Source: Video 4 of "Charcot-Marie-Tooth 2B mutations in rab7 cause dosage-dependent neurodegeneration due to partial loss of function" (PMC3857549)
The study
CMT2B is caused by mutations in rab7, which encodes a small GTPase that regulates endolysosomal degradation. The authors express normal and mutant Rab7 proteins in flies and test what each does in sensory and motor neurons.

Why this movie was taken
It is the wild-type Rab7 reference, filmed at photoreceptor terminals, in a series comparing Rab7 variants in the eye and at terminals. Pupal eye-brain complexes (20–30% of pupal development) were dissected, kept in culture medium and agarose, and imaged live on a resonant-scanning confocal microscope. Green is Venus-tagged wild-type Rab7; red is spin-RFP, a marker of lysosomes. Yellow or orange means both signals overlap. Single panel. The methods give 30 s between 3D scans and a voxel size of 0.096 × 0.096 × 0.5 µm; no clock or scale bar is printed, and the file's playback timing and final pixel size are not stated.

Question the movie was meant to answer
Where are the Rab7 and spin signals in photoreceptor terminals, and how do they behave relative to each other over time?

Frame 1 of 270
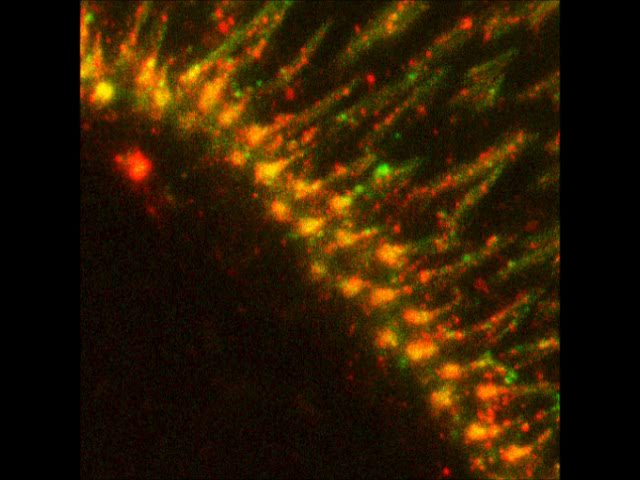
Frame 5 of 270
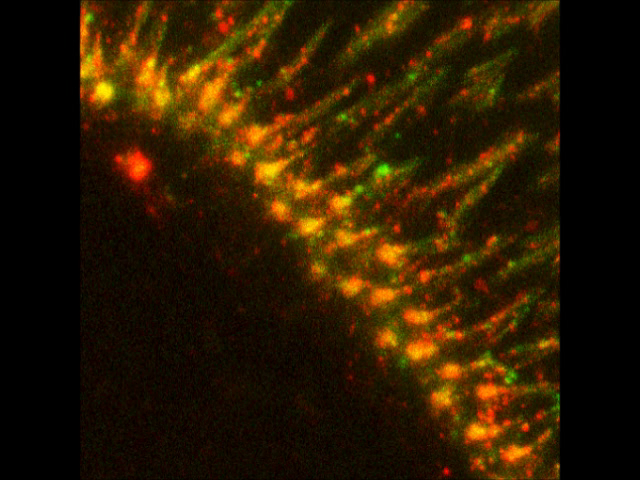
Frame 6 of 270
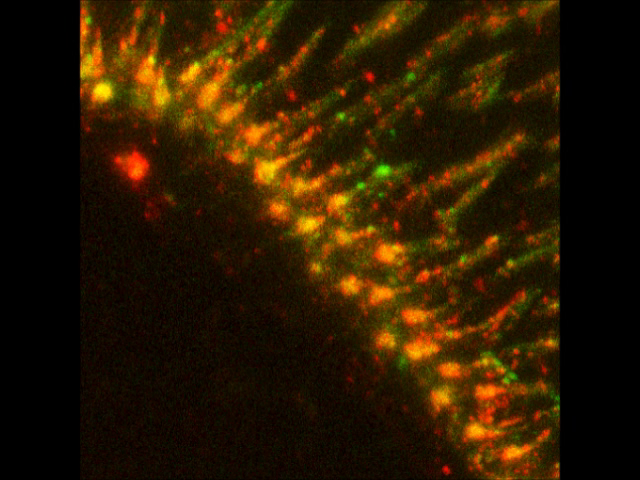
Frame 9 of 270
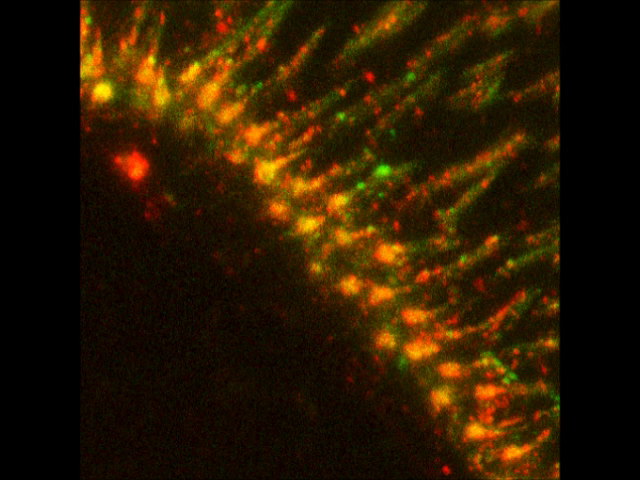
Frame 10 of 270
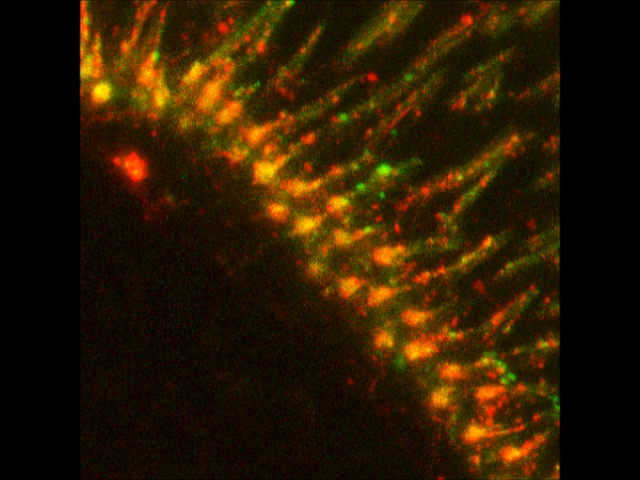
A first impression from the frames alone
A spin-poor Rab7 compartment changes from sphere to rod, persists, meets spin and shortens without becoming spin-rich. The body is round in frames 1-13, becomes a rod by frames 16-19, narrows and creeps slightly up its shaft, dims near frame 154, and is a sharp straight rod again by frames 177-193. Around frame 200 much of it overlaps spin. By frames 208-216 only a short, spin-poor body remains at the shaft end, with a weak mixed patch on the terminal side. Rab7 is known to drive late endosome-lysosome fusion, so a bright Rab7 compartment that stays poor in this lysosomal marker for the whole movie is unexpected. Inference: partial fusion may have converted only the terminal-side part, or this is a tubular or clustered late compartment that cannot finish maturation, or an effect of Rab7 overexpression. A lysosome passing at the moment of shortening would look the same.

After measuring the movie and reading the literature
Long-lived green Rab7 rod in an axon
In one living fly pupal photoreceptor preparation, one bright Rab7-marked body stays poor in a lysosome marker for about half an hour while changing shape back and forth; a lysosome-marker spot overlaps it once, for two images, and does not stay.

What cannot be tested comes first: whether the rod is one membrane, whether its contents mix with a lysosome, and whether it is an endosome at all. The file has two markers, no co-label and no depth.

Rab7 marks late endosomes and spin marks lysosomes, so a bright Rab7 body that stays poor in spin suggests an unfinished step. The body is real: one body in one movie, followed in 61 of 61 distinct images, about 30 min at 30 s per scan; the 270 frames are mostly repeats. It starts at 14 x 10 px, becomes a rod within one image, reaches about 24 x 6.5 px, then shortens to about 12 x 6 px.

Two parts of the description change. The rounding is reversible: it shortens at images 20-21 and 33, and the step at 33 (-9.0 px) exceeds the one at the spin overlap (-7.3 px). The mixed patch on the terminal side is not made by the overlap: a satellite spot is there earlier, and red barely changes (66 before, 73 after).

The overlap lasts two images. Red is a compact spot, then two, then gone, as a passing or overlying vesicle would give. Such bright red is uncommon at shaft sites (4% at image 45), so the coincidence is notable. But a link between red and shortening fails with a fixed measuring box, and in other bodies 6 of 31 red spikes versus 63 of 533 other steps show shortening, which is inconclusive. Whole-field green sharpness correlates weakly with length, though local sharpness does not, so focus may contribute.

Is persistence unusual? The paper's cell-body rate, 8-9% conversion per 5 min, would leave 59% unconverted after 30 min (inference). My tracks speak less kindly: 2 of 15 early bodies here and 16 of 113 in the eye last to image 58. Track loss is not conversion, but I cannot call this duration typical.

I favour an unconverted late-endosomal body or cluster (50%). The chief rival is a non-endosomal pool of overexpressed protein (30%): K157N, poorly recruited to endosomes, shows larger spin-poor rods for its whole movie, and such proteins accumulate at synapses without Rab5 or Hrs.

Figure 5 of the source shows round compartments and conversion, not this rod. Nearest published work: the source itself; Rab7-only vesicles merging and splitting with lysosomal ones in cultured cells; and extending spin-positive tubules in fly muscle. What is left as new is one body's shape history, of low interest. Full stacks with Rab5/Hrs co-label or correlative electron microscopy would decide its identity.

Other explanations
1. Non-endosomal pool of overexpressed Venus-Rab7 (cytosolic swelling, neurite segment or aggregate). About 30%. For: K157N, with 10-40% of WT photoreceptor compartments (Fig 8), has larger spin-poor rods lasting all 33 images; CMT2B proteins accumulate at synapses excluding Rab5/Hrs (Figs 2G, 3A). Against: this body is WT Rab7, which overlaps Rab5/Hrs in part. No co-label exists here: untested.
2. Partial fusion or conversion of the terminal-side part (first reader). About 8%. For: +67 red excess and -7.3 px in the same step; 3/10 WT red spikes versus 22/188 other steps are followed by shortening in other bodies; in-mask correlation -0.32 (p 0.012). Against: red does not stay; patch predates the event; larger shortening at image 33 without a red spike; correlation -0.19 (p 0.15) without the event steps, -0.12 (p 0.37) with a fixed red box.
3. Compartment that cannot mature. About 5%. For: low tracked survival of other bodies (2/15). Against: 30 min cannot separate slow from blocked.
4. Focus or tilt producing the shape changes. About 7%. For: whole-field green sharpness correlations above. Against: neighbourhood sharpness does not correlate with length (r 0.04, p 0.75) and is ordinary at images 20, 21, 33 and 46 in green (z -0.1 to 0.3). My earlier statement that neighbours do not change together was untested; this is the test, and it is mixed.
Repeats and saturation are excluded; bleaching cannot cause persistence.

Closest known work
Nearest: PMC3857549 (source; opened): same tissue and markers; spin-poor Rab7 compartments and their conversion. Left as new: one elongated body in an axon followed for 30 min with reversible shape.
PMC3200357 (opened in part): Rab7-only and LAMP1 vesicles tracked live for 30 min in BS-C-1 cells, with merging and splitting. Differs: cultured non-neuronal cells, no rod in passages read.
PMC4574298 (opened in part): Spin-RFP lysosome tubules in fly muscle extend and retract. Differs: spin-positive, muscle.
PMC10035078 (opened in part): dynein and RAB7 late endosomes in dendrites; no spin-poor rod in passages read.
PMC5816708 (opened in part): review of membrane degradation in neurons, including terminals; no such rod in passages read.

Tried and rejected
270 time points: only 61 images. Bleaching: half-max length is scale-free. Recurrent red-linked shortening: in-mask r -0.32 (p 0.012), lost without images 44-46 or with a fixed box; a mask shrinking with the body can bias in-mask red. Event-locked search in other bodies: 6/31 versus 63/533, inconclusive. Conversion of the patch: red barely changes. Focus: weak positive with whole-field green, none locally or in red. Detector hits in T22N and V162M reduced by eye to diffuse patches. Automatic tracks may be lost or swapped.

